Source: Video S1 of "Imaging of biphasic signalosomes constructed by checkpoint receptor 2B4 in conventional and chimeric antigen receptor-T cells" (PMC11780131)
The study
The authors image the co-signaling receptor 2B4 (SLAMF4/CD244), its ligand CD48 and associated signaling molecules in mouse T cells. The T cells are placed on glass-supported lipid bilayers that stand in for an antigen-presenting cell, as a model of the immunological synapse.

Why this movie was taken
It is part of the basic description of where 2B4 is and how it behaves where a T cell touches the bilayer. Primary mouse CD4+ T cells with the transgenic AND T cell receptor were transduced with mouse 2B4 tagged with EGFP (green). Both bilayers carry the MHC class II molecule I-Ek loaded with the antigen peptide MCC88-103, and the adhesion molecule ICAM-1. Left panel: no CD48. Right panel: CD48 added. TIRF microscopy, which shows only fluorescence close to the bilayer; one frame every 2.5 s, clock printed from 0 to 300 s. Scale bars 5 µm.

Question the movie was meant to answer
How is 2B4 distributed over the contact surface through time, and does this differ with and without CD48?

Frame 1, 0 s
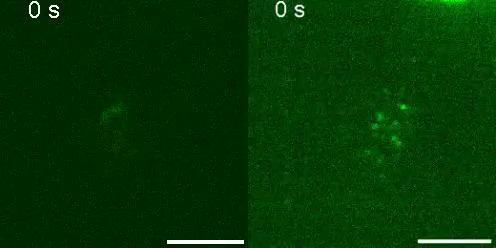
These CD4+ T cells are starting to build immunological synapses on bilayers that act as artificial antigen-presenting cells. The AND TCR reads MCC peptide on I-Ek, while the integrin LFA-1 grips ICAM-1. In other work on such bilayers, triggered TCRs gather into signaling microclusters as the cell spreads, and actin flow and dynein-driven transport then carry them inward to a central cluster ringed by LFA-1. 2B4 signals through tyrosine motifs in its tail that recruit SAP-family adaptors or phosphatases. The experiment asks whether 2B4 needs its ligand CD48 on the opposing membrane to cluster and to join this pattern.

Both cells have probably only just touched down, as 2B4-EGFP lies near the bilayer over only a few micrometers. Without CD48, 2B4 forms a faint, blurred arc with weaker signal beside it, as expected if unclustered receptor is simply carried in on the approaching membrane. With CD48, 2B4 is already in about eight separate puncta with little signal between them. CD48 binding has probably trapped 2B4 at the first points of close contact, although microvillus tips alone could also look punctate in TIRF. The panels differ in background, so the pattern is a safer comparison than the brightness.

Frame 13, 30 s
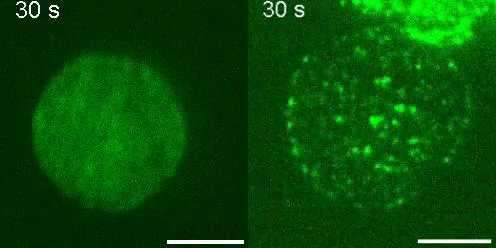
Both T cells flatten and spread over the bilayer within 30 s, the contact reaching about 10 µm across without CD48 and about 12 µm with it. Actin polymerisation at the cell edge, driven by TCR and LFA-1 engagement, probably powers this. Without CD48, the membrane first attaches through curved folds with gaps between them. The gaps close by 30 s, leaving 2B4 spread almost evenly over the disc, so its earlier patchiness mostly reflected uneven membrane contact. TCR ligand and ICAM-1 are evidently not enough to cluster 2B4 in this cell.

With CD48, 2B4 gathers into dozens of puncta. At 25 s it forms an arc along one advancing edge, which is a row of separate puncta by 30 s, suggesting that new clusters form where fresh membrane meets ligand. Larger puncta lie nearer the middle, perhaps through growth or merging. Persistent puncta across a broad contact make microvillus tips alone a less likely explanation and favour trapping by CD48.

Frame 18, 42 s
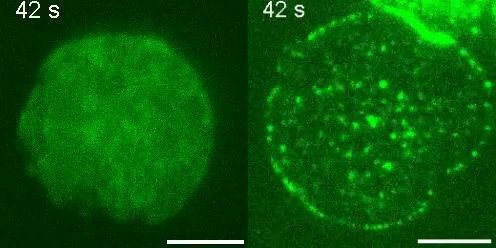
Both T cells are still spreading, and new 2B4 clusters keep appearing at the advancing rim only where CD48 is present. Contacts widen from about 10 to 12.5 µm without CD48 and from about 12.5 to 15 µm with it. Each edge thus advances roughly 0.1 µm/s, so in these two cells CD48 changes 2B4 organisation more than spreading.

With CD48, scattered rim puncta become a nearly continuous beaded line that stays at the edge as it moves outward. Probably 2B4 there keeps meeting unbound CD48 as the lamellipodium lays down fresh membrane. The largest central punctum barely shifts, while the zone behind the rim holds mostly small, faint puncta; some rim clusters may dissolve or move inward, but wholesale centripetal transport is not yet evident.

Without CD48, 2B4 shows only faint mottling that shifts between frames, with no lasting clusters or rim enrichment. One margin becomes ragged, probably from uneven lamellipodial attachment.

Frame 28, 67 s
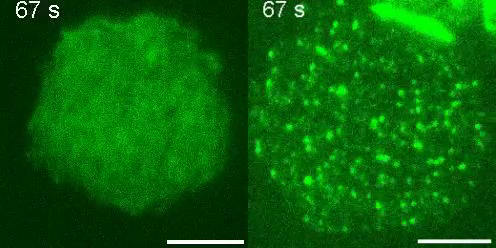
Both T cells stop spreading at about 50 s, and where CD48 is present the 2B4 clusters then begin moving inward from every flank. The contacts settle near 13 µm without CD48 and reach at least 16 µm with it, where part of the edge leaves the imaged area. The ragged, lobed margin without CD48 suggests uncoordinated lamellipodial protrusion and retraction.

With CD48, the beaded rim breaks up from 47 s and is mostly separate puncta by 60 s. Outer clusters then drift centripetally at about 0.03 µm/s while those in the middle stay put, so the field converges rather than the whole cell shifting. Probably retrograde actin flow takes over once the edge no longer advances; TCR microclusters likewise move inward after maximal spreading (PMC4923147). One bright former rim cluster shifts inward by only about 0.5 µm in 20 s, so not all clusters follow equally. The largest central cluster seems to split, and no central accumulation has formed.

Without CD48 on the bilayer, 2B4 stays diffuse despite the mature contact, strengthening the case for ligand-dependent clustering. CD4+ T cells also carry CD48 themselves (PMC8024546), but that evidently does not suffice here.

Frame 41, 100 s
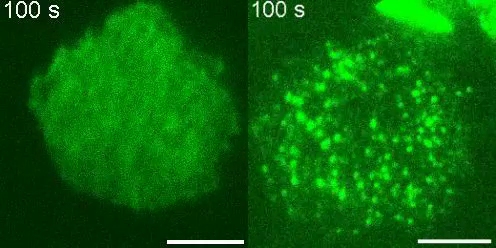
With CD48, the T cell keeps carrying its 2B4 clusters inward from all flanks, as it has since spreading stopped. Outer clusters drift at about 0.03 µm/s on average, the fastest near 0.05 µm/s, whereas a bright cluster near the middle hardly moves, as expected where the flow converges. As they converge, clusters gather into chains and larger irregular patches, most clearly from 90 s. Faint 2B4 remains outside them, so the membrane there probably stays attached and the clusters move across it, although some edge retraction could contribute. Retrograde actin flow is the likely driver. TCR microclusters in AND T cells travel about three times faster, 5.5 µm/min (PMC3421155), so 2B4–CD48 clusters are probably coupled to actin more loosely, directly or through neighbouring molecules. The result so far is a loose, uneven band around a sparser middle, with no central cluster.

Without CD48, 2B4 stays diffuse across a contact still about 13 µm wide, even as lobes protrude and retract at its margin. Continued edge activity alone therefore does not sweep unbound 2B4 inward.

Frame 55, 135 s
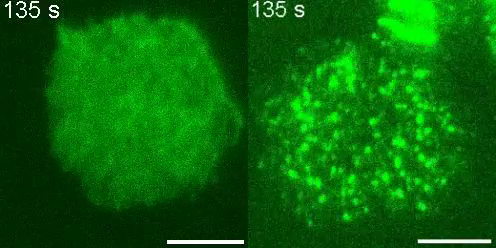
With CD48, the T cell keeps drawing 2B4 clusters inward from all flanks at about 0.025 µm/s, but the transport is uneven and does not finish in a central cluster. It slows to about 0.01 µm/s after 117 s on the flank facing the neighbouring cell, where the large patch branches and reshapes with little net advance. The near-central cluster stays put while dimming, again as expected where the flow converges. A chain of clusters lines up by 117 s and separates by 130 s, so neighbours can meet without fusing for good. The loose band around a sparse middle is clearest near 117 s, then blurs as puncta occupy more of the interior and others appear outside it. Probably actin flow drags clusters with variable grip while the edge still supplies new ones.

Without CD48, a broad lobe protrudes from one flank and withdraws between 122 and 130 s. 2B4 fills it as evenly as the main contact, so even vigorous edge movement leaves unbound receptor unclustered.

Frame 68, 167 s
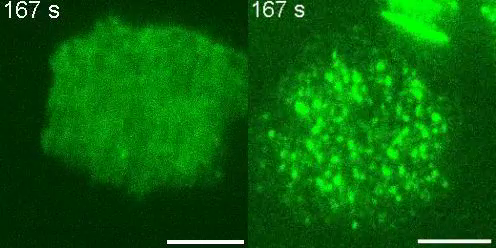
With CD48, the T cell keeps pulling its 2B4 clusters inward from all sides, a little more slowly at about 0.02 µm/s, without emptying the periphery. The large patch facing the neighbouring cell opens into a loose ring by 145 s, stretches into parallel streaks pointing toward the synapse centre by 162 s, then breaks into separate puncta by 167 s. That flank had nearly stalled, but after 150 s its clusters move in as fast as the others, at roughly 0.025 µm/s. Another group tightens into one bright cluster, and the centre stays still, so whole-cell drift is unlikely. Probably radial actin flow shears weakly held assemblies while others slip or merge. Puncta still fill a roughly 13 µm field, with no central cluster.

Without CD48, the T cell withdraws one margin by about 1 µm while a broad lobe extends elsewhere. 2B4 stays nearly uniform throughout. One small, faint spot from about 157 s, perhaps a vesicle near the membrane, is the only hint of structure.

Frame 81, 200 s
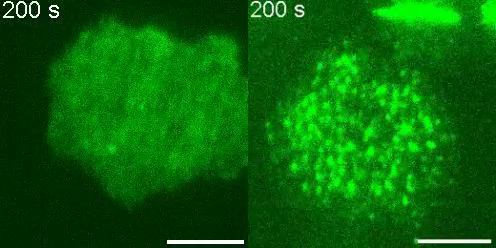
With CD48, the T cell draws its 2B4 clusters into a somewhat tighter field, yet still does not deliver them to a central cluster. The dense part of the field narrows from about 12 to 10–11 µm, with only faint puncta outside it. One flank clears as its puncta shift inward by roughly 1–1.5 µm, while a neighbouring group holds its position and is left projecting. This again suggests uneven grip between clusters and actin, although local edge retraction could contribute. The cluster that had tightened at 167 s spreads into a loose patch by 185 s, then resolves into several puncta, so its compaction was temporary. An elongated cluster near the middle persists from 185 s, but remains one among many.

Without CD48, the T cell extends a lobe between 185 and 190 s and withdraws it by 200 s, while a pointed protrusion grows elsewhere. 2B4 stays diffuse through this. The small spot persists and drifts less than 1 µm, favouring a real structure such as a vesicle over noise.

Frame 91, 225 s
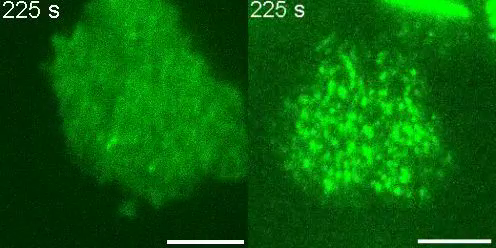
With CD48, the T cell keeps drawing 2B4 clusters inward at about 0.02 µm/s although the field they occupy hardly shrinks. The dense area stays between 10 and 11 µm wide, and puncta fill the previously sparse middle without building a central cluster. Probably newly trapped 2B4 near the edge replaces much of what moves in. The projecting group that had held its position stays still until about 212 s and then moves in at the same pace as the rest: its compact patch stretches and breaks into puncta, and by 225 s a streak about 2 µm long points toward the centre. Probably inward actin flow is now pulling on clusters that earlier resisted it.

Without CD48, the T cell withdraws one flank by roughly 2–3 µm up to 217 s, then extends a broad lobe beside it. The pointed protrusion shrinks back, leaving a small patch that is separate at the bilayer, perhaps residual adhesion. 2B4 stays diffuse throughout. The persistent spot brightens and lengthens, and a second appears around 212 s; both are probably vesicles or tubules near the membrane, though small 2B4 clusters cannot be excluded.

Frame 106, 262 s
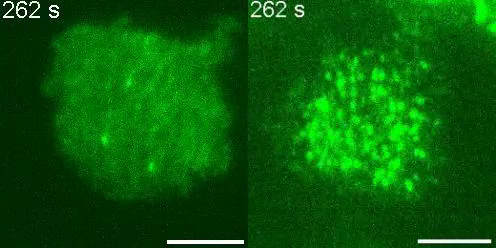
With CD48, the T cell goes on drawing its 2B4 clusters inward at about 0.02 µm/s, and the dense field now narrows from about 10–11 to 9–9.5 µm. The dim membrane around it also shrinks, from about 13 to 12 µm across, so retraction of the contact contributes alongside movement of clusters within it. One flank clears by roughly 1 µm as its outer puncta are lost or move in, while an adjoining group lags and is left projecting. From about 250 s separate small puncta appear beyond the field on the flank facing the neighbouring cell. One of them travels inward at about 0.05 µm/s, so they probably belong to this T cell and mark local re-attachment. On another side a pair of puncta joins into one bright cluster and hardly moves for about 20 s, while a larger patch tightens by 250 s and then loosens. Probably actin drags weakly held clusters past ones anchored by more CD48 bonds. No central cluster forms.

Without CD48, the T cell withdraws its long lobe by about 250 s and pulls back a side lobe, rounding to about 12 µm. 2B4 stays diffuse, so contraction of the contact does not cluster it either. The elongated spot splits into two by 230 s, and a new spot is clear by 262 s. Another stays fixed while the margins move, suggesting a docked vesicle or endocytic site, though a small cluster remains possible.

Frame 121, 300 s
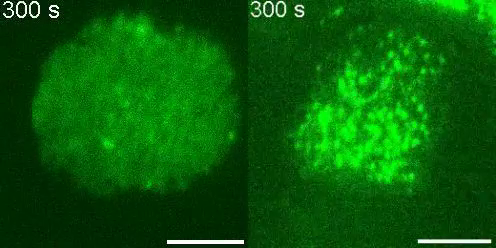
With CD48, the T cell reopens its synapse on one side while 2B4 stays compacted elsewhere, so the dense field stops shrinking at about 9–9.5 µm. The small puncta on the flank facing the neighbouring cell become more numerous and spread into a wedge up to 1–1.5 µm beyond the old field, while individual ones still move inward at roughly 0.01–0.04 µm/s. Renewed protrusion probably meets free CD48 there and seeds clusters that then join the inward flow. The lagging group on the opposite side moves in by roughly 0.5 µm, and a lateral patch tightens by 287–295 s. By 300 s, other puncta link into a curved chain. Clusters fill a lopsided field without a central cluster, yet 2B4 signal over the middle of the contact is now nearly three times its level at 40 s.

Without CD48, the T cell respreads slightly, to about 12.5 µm, and 2B4 again fills the contact evenly. One spot fades and another dims and returns. The fixed spot holds its place within about 0.2 µm until 290 s, then shifts about 1 µm to the margin, fitting a docked vesicle or membrane fold, although a small lasting cluster cannot be excluded.

Over five minutes, these two cells suggest that CD48 is needed for widespread 2B4 clustering, while inward transport remains incomplete.

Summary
The AND CD4+ T cells build synapses as the TCR reads MCC on I-Ek and LFA-1 grips ICAM-1. 2B4 reports how one co-signaling receptor is organised when its ligand is absent or present on the bilayer. Both cells touch down at 0 s and spread until about 50 s, to roughly 13 µm without CD48 and at least 16 µm with it.

Without CD48, 2B4 covers the contact almost evenly, even while lobes extend and withdraw up to 300 s. Only a few spots appear, from about 157 s.

With CD48, 2B4 forms about eight puncta at 0 s and dozens by 30 s. New clusters line the advancing rim at 42 s and separate by 60 s, probably as fresh membrane stops meeting free ligand. As spreading stops, at about 47 s, clusters on all flanks start moving inward, at about 0.03 µm/s at first and 0.02 µm/s later, and they continue to 300 s. Actin-driven transport is the likely cause. They join, stretch and split, and their dense field narrows to 9–9.5 µm by 262 s, while 2B4 signal over the middle of the contact nearly triples between 40 and 300 s. One flank reopens from about 250 s, and no single central cluster has formed by 300 s.

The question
The movie answers clearly for these two cells, but only partly for the population. Without CD48, 2B4 is distributed almost uniformly over the contact throughout (67, 135, 225 and 300 s). With CD48, 2B4 is punctate from first contact (0 s), spreads as clusters across the whole synapse (67 s), then concentrates by steady centripetal movement into a denser, irregular field (135–300 s) without a central cluster. TCR ligand and ICAM-1 therefore do not suffice for widespread clustering, and CD48 on the opposing membrane probably traps 2B4 by binding it. One cell per condition, unequal background and no marker for CD48, TCR or signaling molecules leave variability, colocalisation and signaling unresolved.

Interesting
1. New 2B4 clusters appear at the advancing rim (25–42 s), and small puncta appear beyond the old field from about 250 s. Fresh membrane meeting free CD48 may seed clusters. I am moderately confident: the late puncta move toward this cell's centre, so they probably are not the neighbour's, but nothing marks free CD48. Labelled CD48, a membrane marker and Arp2/3 inhibition would test this.

2. Clusters move inward on every flank from the moment spreading stops, yet at 0.02–0.03 µm/s, about three to four times slower than TCR microclusters in AND T cells (5.5 µm/min, PMC3421155). Some groups lag for tens of seconds, as on the flank facing the neighbour (117–150 and 200–212 s), then stretch into streaks (162 and 225 s). The movement is clear, but loose or variable coupling to actin is a guess. Two-colour imaging with F-actin, latrunculin and tail-deleted 2B4 would test it. TCR co-imaging would show whether they travel together.

3. Without CD48, a few spots appear late, and one stays within about 0.2 µm from around 210 to 290 s while the margins move. They could be vesicles, endocytic sites or small ligand-independent clusters. I have low confidence in their identity. Surface-only labelling, clathrin or Rab markers, and a control membrane protein would distinguish these.

